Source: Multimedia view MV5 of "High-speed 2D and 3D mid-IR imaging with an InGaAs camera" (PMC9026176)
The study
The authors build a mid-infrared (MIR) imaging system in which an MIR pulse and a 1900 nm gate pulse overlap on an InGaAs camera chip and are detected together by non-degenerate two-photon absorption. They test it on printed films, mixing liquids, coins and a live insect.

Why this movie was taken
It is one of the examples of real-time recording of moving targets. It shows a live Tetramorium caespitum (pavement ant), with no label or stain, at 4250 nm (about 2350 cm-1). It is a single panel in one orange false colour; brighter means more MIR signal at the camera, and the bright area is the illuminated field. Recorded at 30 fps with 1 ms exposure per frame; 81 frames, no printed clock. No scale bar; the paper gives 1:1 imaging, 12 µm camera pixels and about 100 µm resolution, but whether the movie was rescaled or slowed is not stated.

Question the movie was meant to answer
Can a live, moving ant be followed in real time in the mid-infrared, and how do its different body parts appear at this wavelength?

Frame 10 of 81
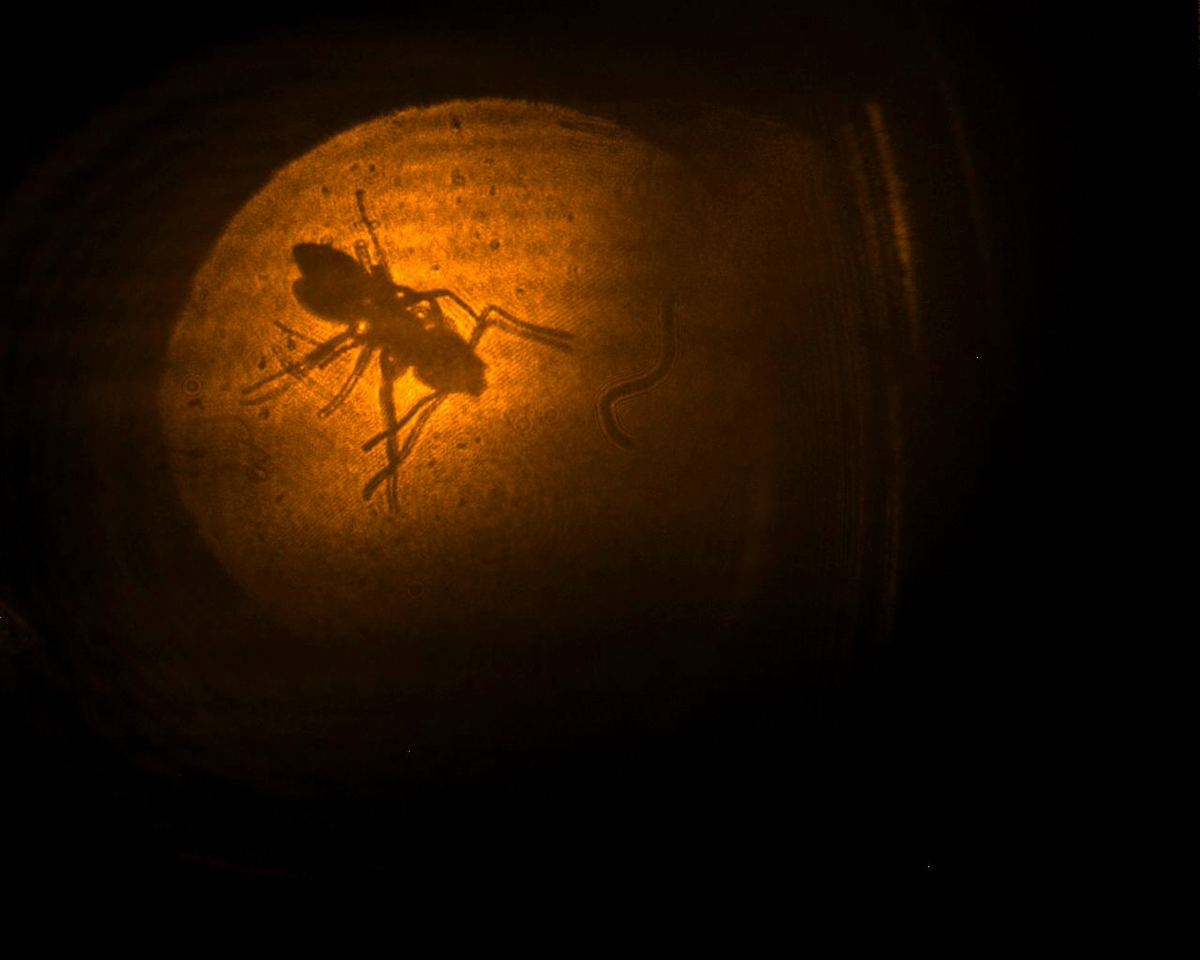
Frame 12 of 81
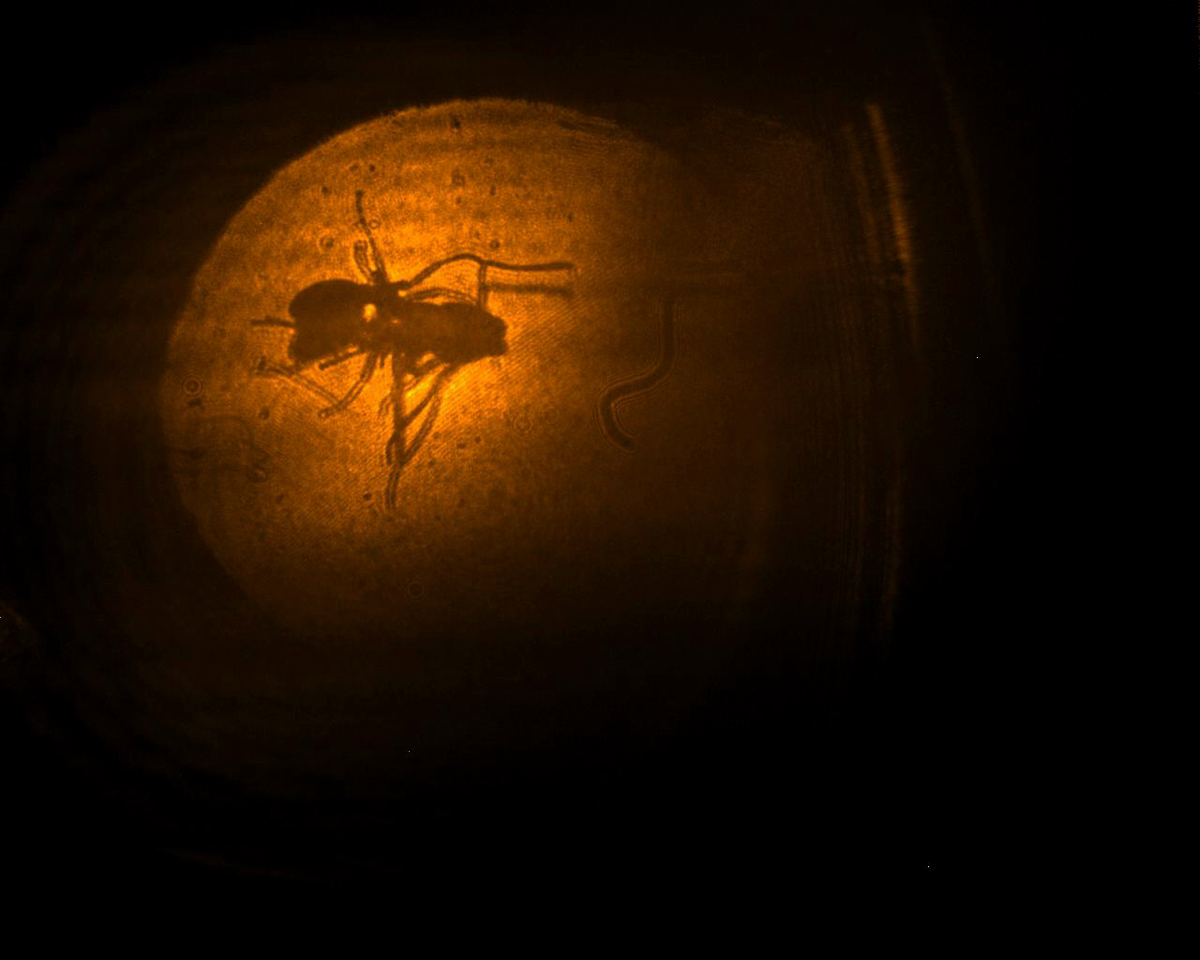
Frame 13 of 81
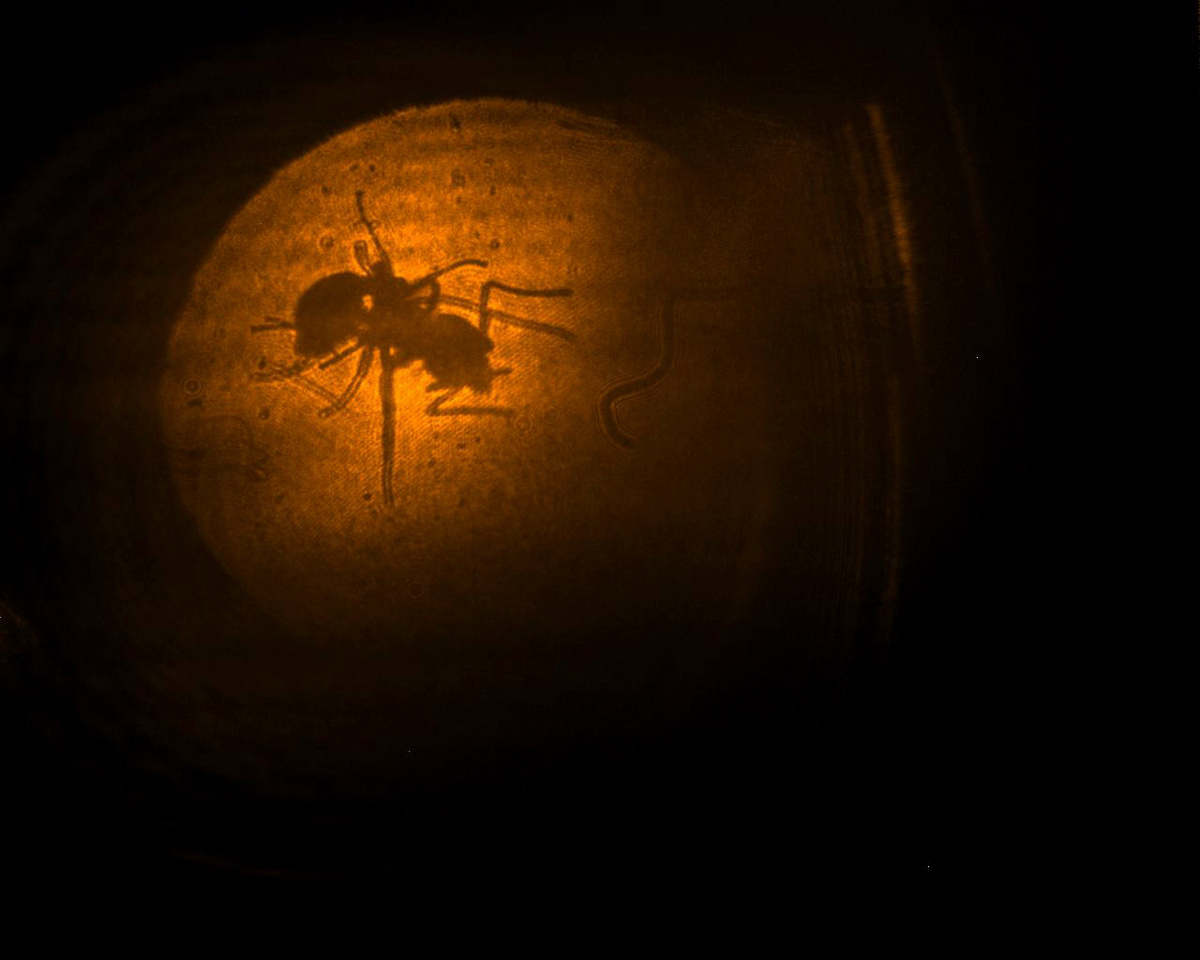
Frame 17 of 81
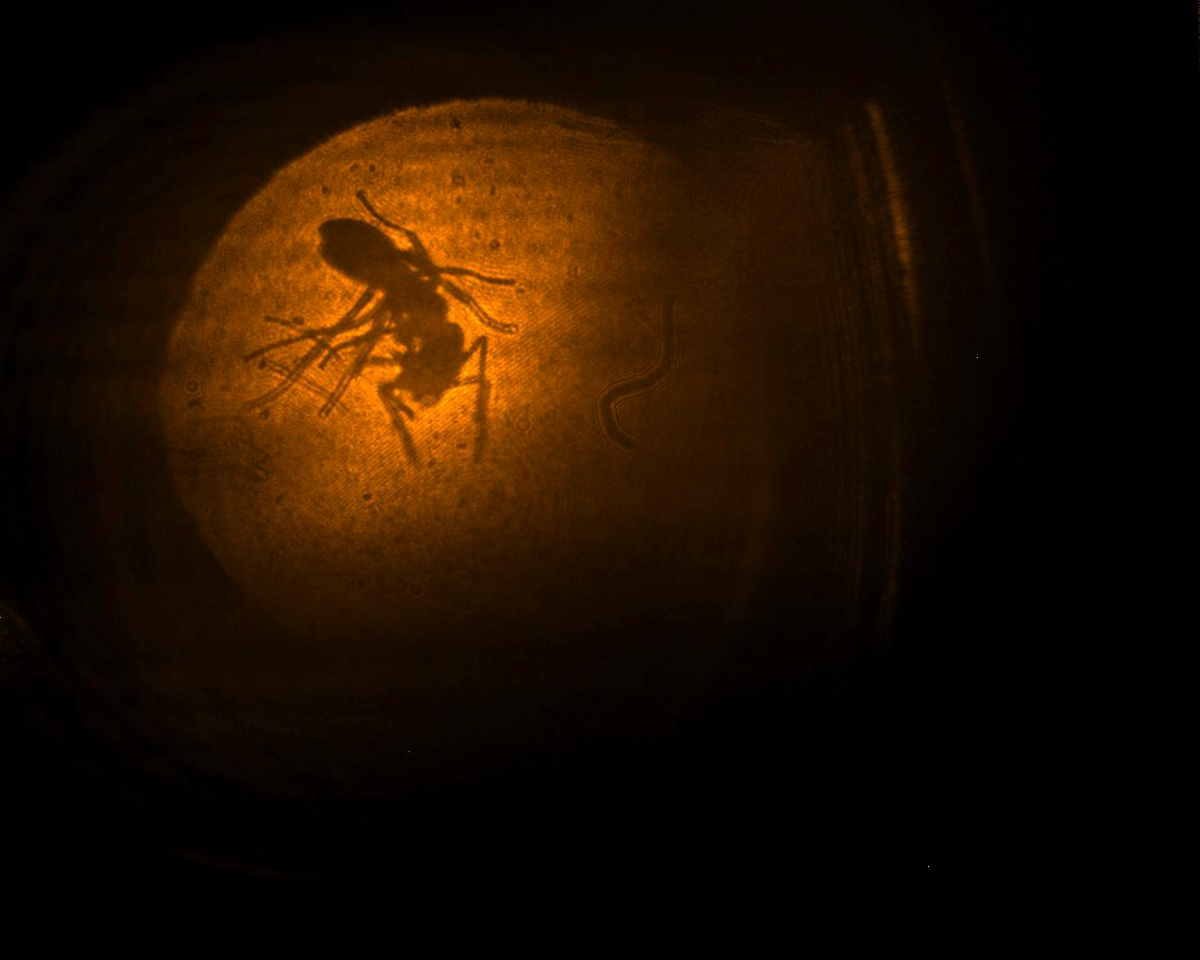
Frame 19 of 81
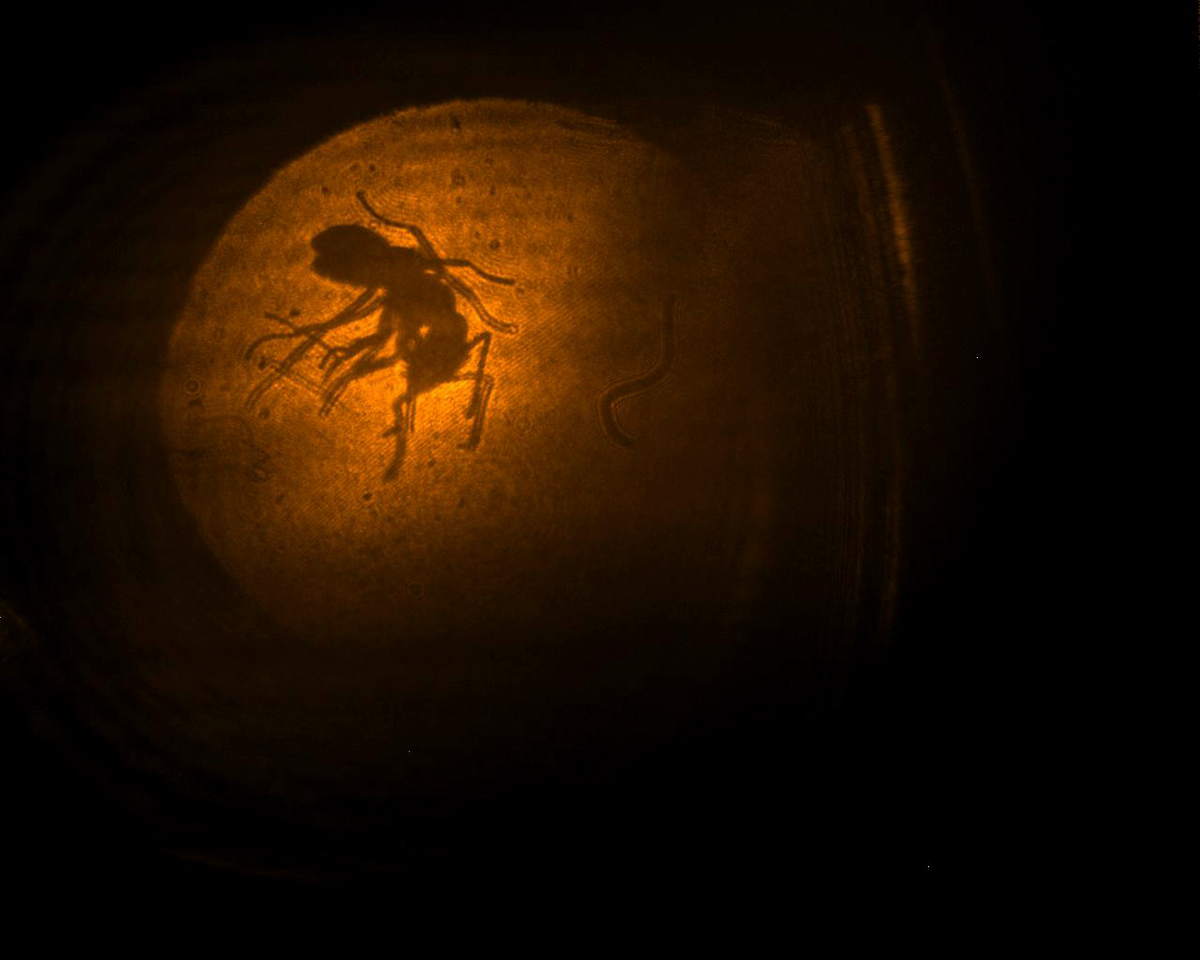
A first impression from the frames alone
The antenna cleaner is loaded in two ways: antenna onto a planted foreleg, or foreleg brought up to a waiting antenna. Seen: in strokes 1 and 2 the foreleg is extended with its foot on the surface, and the antenna comes to lie across it (7-12, 44-48). In stroke 3 the antenna is already held straight back (53-55) before a foreleg with a curled tip rises to meet it (58-62). This corrects the summary, which calls the foreleg planted in all three. Inference: antenna placement and foreleg placement may be separable motor modules that can run in either order, and the same wiping result follows with a different source of force (ground reaction against a planted leg, or leg and neck muscles alone).

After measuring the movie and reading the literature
Ant wipes antenna with foot planted or lifted
In three antenna-cleaning strokes by one ant, the foot of the cleaning leg stayed still at floor level in one, slid near floor level in another and was held curled and apparently off the floor in the third, but the claimed reversal in which limb arrives first does not hold up.

First, what is missing. Height and force at the cleaning foot cannot be measured directly from this single view, and there are three strokes from one flank of one ant. Foot height below is read from a double image that the paper does not explain.

Ants clean an antenna by clamping it in the same-side foreleg, pulling the flagellum through and then licking the cleaner. Three such strokes are visible (frames 7-12, 43-48, 58-64). The reader claimed two loading modes: antenna brought to a planted foreleg, or foreleg raised to a waiting antenna.

Every limb is imaged twice with a vertical offset. Static background, debris and the three resting feet that could be read share 45-50 pixels, which I take to mark the walking surface. The cue is imperfect: curled forelegs that look lifted in frames 1 and 3 read 46 and 40 pixels, so a value near 45 does not prove contact. Two other movies lack a 45-pixel peak.

Foot placement then differs across the strokes. In stroke 1 the foot reads 43-44 pixels in its clearest frames and hardly moves. In stroke 3 the curled foot matches at 27-31 pixels; shifted by 45 pixels only 21-41% of it falls on dark image, against 77-99% at 30. Frame 65, after release, is ambiguous (43 scores above 29). Stroke 2 is intermediate: near the surface but sliding about 19 pixels, more than the stroke 3 foot. So one of three strokes, not two, shows a still foot, and graded variation fits as well as two modes.

The order claim fails. Before stroke 2 the foreleg is already at the bend of the forward-held antenna (39-41), and the two are crossed by frame 43. Stroke 1 looks alike: leg at the bend in 5-6, both sweeping in 7, foot down by 8. In stroke 3 the antenna is not waiting: back in 53-54, down in 55, forward in 56, back in 57, contact in 58.

The simplest account is one known behaviour with variable foot placement. That the foot can be off the floor during a stroke is likely, but rests on one stroke. Separable motor modules and sources of force are untested.

The source paper's text and ant figure say only that the ant is live and its legs translucent. The nearest study, on Camponotus, describes the stroke and mouth cleaning without scoring foot contact in what I read. What remains is a small postural detail.

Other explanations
1. Two loading modes with reversed order, as first written (about 8%). For: no foreleg is seen against the antenna in frames 53-57, whereas one is in 39-41. Against: 0 of 2 strokes show the antenna coming to an already planted foot, and in stroke 3 the antenna is moving.

2. Foot position varies continuously rather than in two modes (about 50%, compatible with the best explanation). For: stroke 2 is intermediate and slides more than stroke 3. Against: three strokes only.

3. The stroke 3 foot rests on something else, such as a second wall or another leg (about 10%). For: some appendages reach offsets near 0-10 px, so zero offset may be a wall. Against: the foot is near 30 px and no limb is seen under it.

4. The double image is not a usable height cue (about 15%). For: apparently lifted forelegs at 40 and 46 px; the other flank could not be checked. Against: 3 of 3 readable resting feet, debris and background share 45-50 px.

5. The curl is the tibial spur and not the foot tip (about 15%). About 100 µm resolution cannot settle it. The off-plane reading would then apply to the tibia-tarsus joint and the foot itself would be unplaced.

6. The process in 53-55 is a leg (about 3%). Against: it arises from the front of the head and continues as the antenna.

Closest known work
Nearest: PMC4632583 (opened). Camponotus rufifemur lowers its head slightly, clamps one antenna in the same-side foreleg cleaner, pulls the flagellum through, then cleans the cleaner with the mouthparts (88 movements, 10 ants). Same: the act, the side, the mouth step. Differs: another species; foot contact and which appendage moves first are not scored in what I read; its supplementary video was not seen. Left as new: one stroke in which the cleaning foot appears off the walking surface, beside one in which it is still at floor level, in the same ant.

PMC8471180 (opened in passages): Camponotus japonicus makes the grooming gesture even without cleaners. No limb kinematics in those passages.

PMC4599031 (Drosophila) and PMC11298632 (bumblebee), opened in passages: antennal grooming, nothing on foot placement in what was returned.

Jander 1976 on bee foreleg grooming, cited in PMC4632583, was not opened and may hold an older description.

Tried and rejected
Patch matching for the stroke 2 foot was spoiled by the crossing antenna and replaced by darkness steps and the frame 49 hook. Containment failed on the semi-transparent midleg and the frame 49 hook; frame 3 and the antenna tips worked. First foot-tip tracking caught background and antenna and was redone; the redone midleg track was also unreliable (384 v 405), so stillness of that foot rests on a check (405-402 over frames 60-71). Resting feet on the other flank could not be matched and frames 36-38 and 48 of the left-flank foot gave mixed peaks. No sign of fully repeated frames: every frame-to-frame difference is 4.0 or more. Ten paper searches returned no score of foot contact during antennal cleaning.

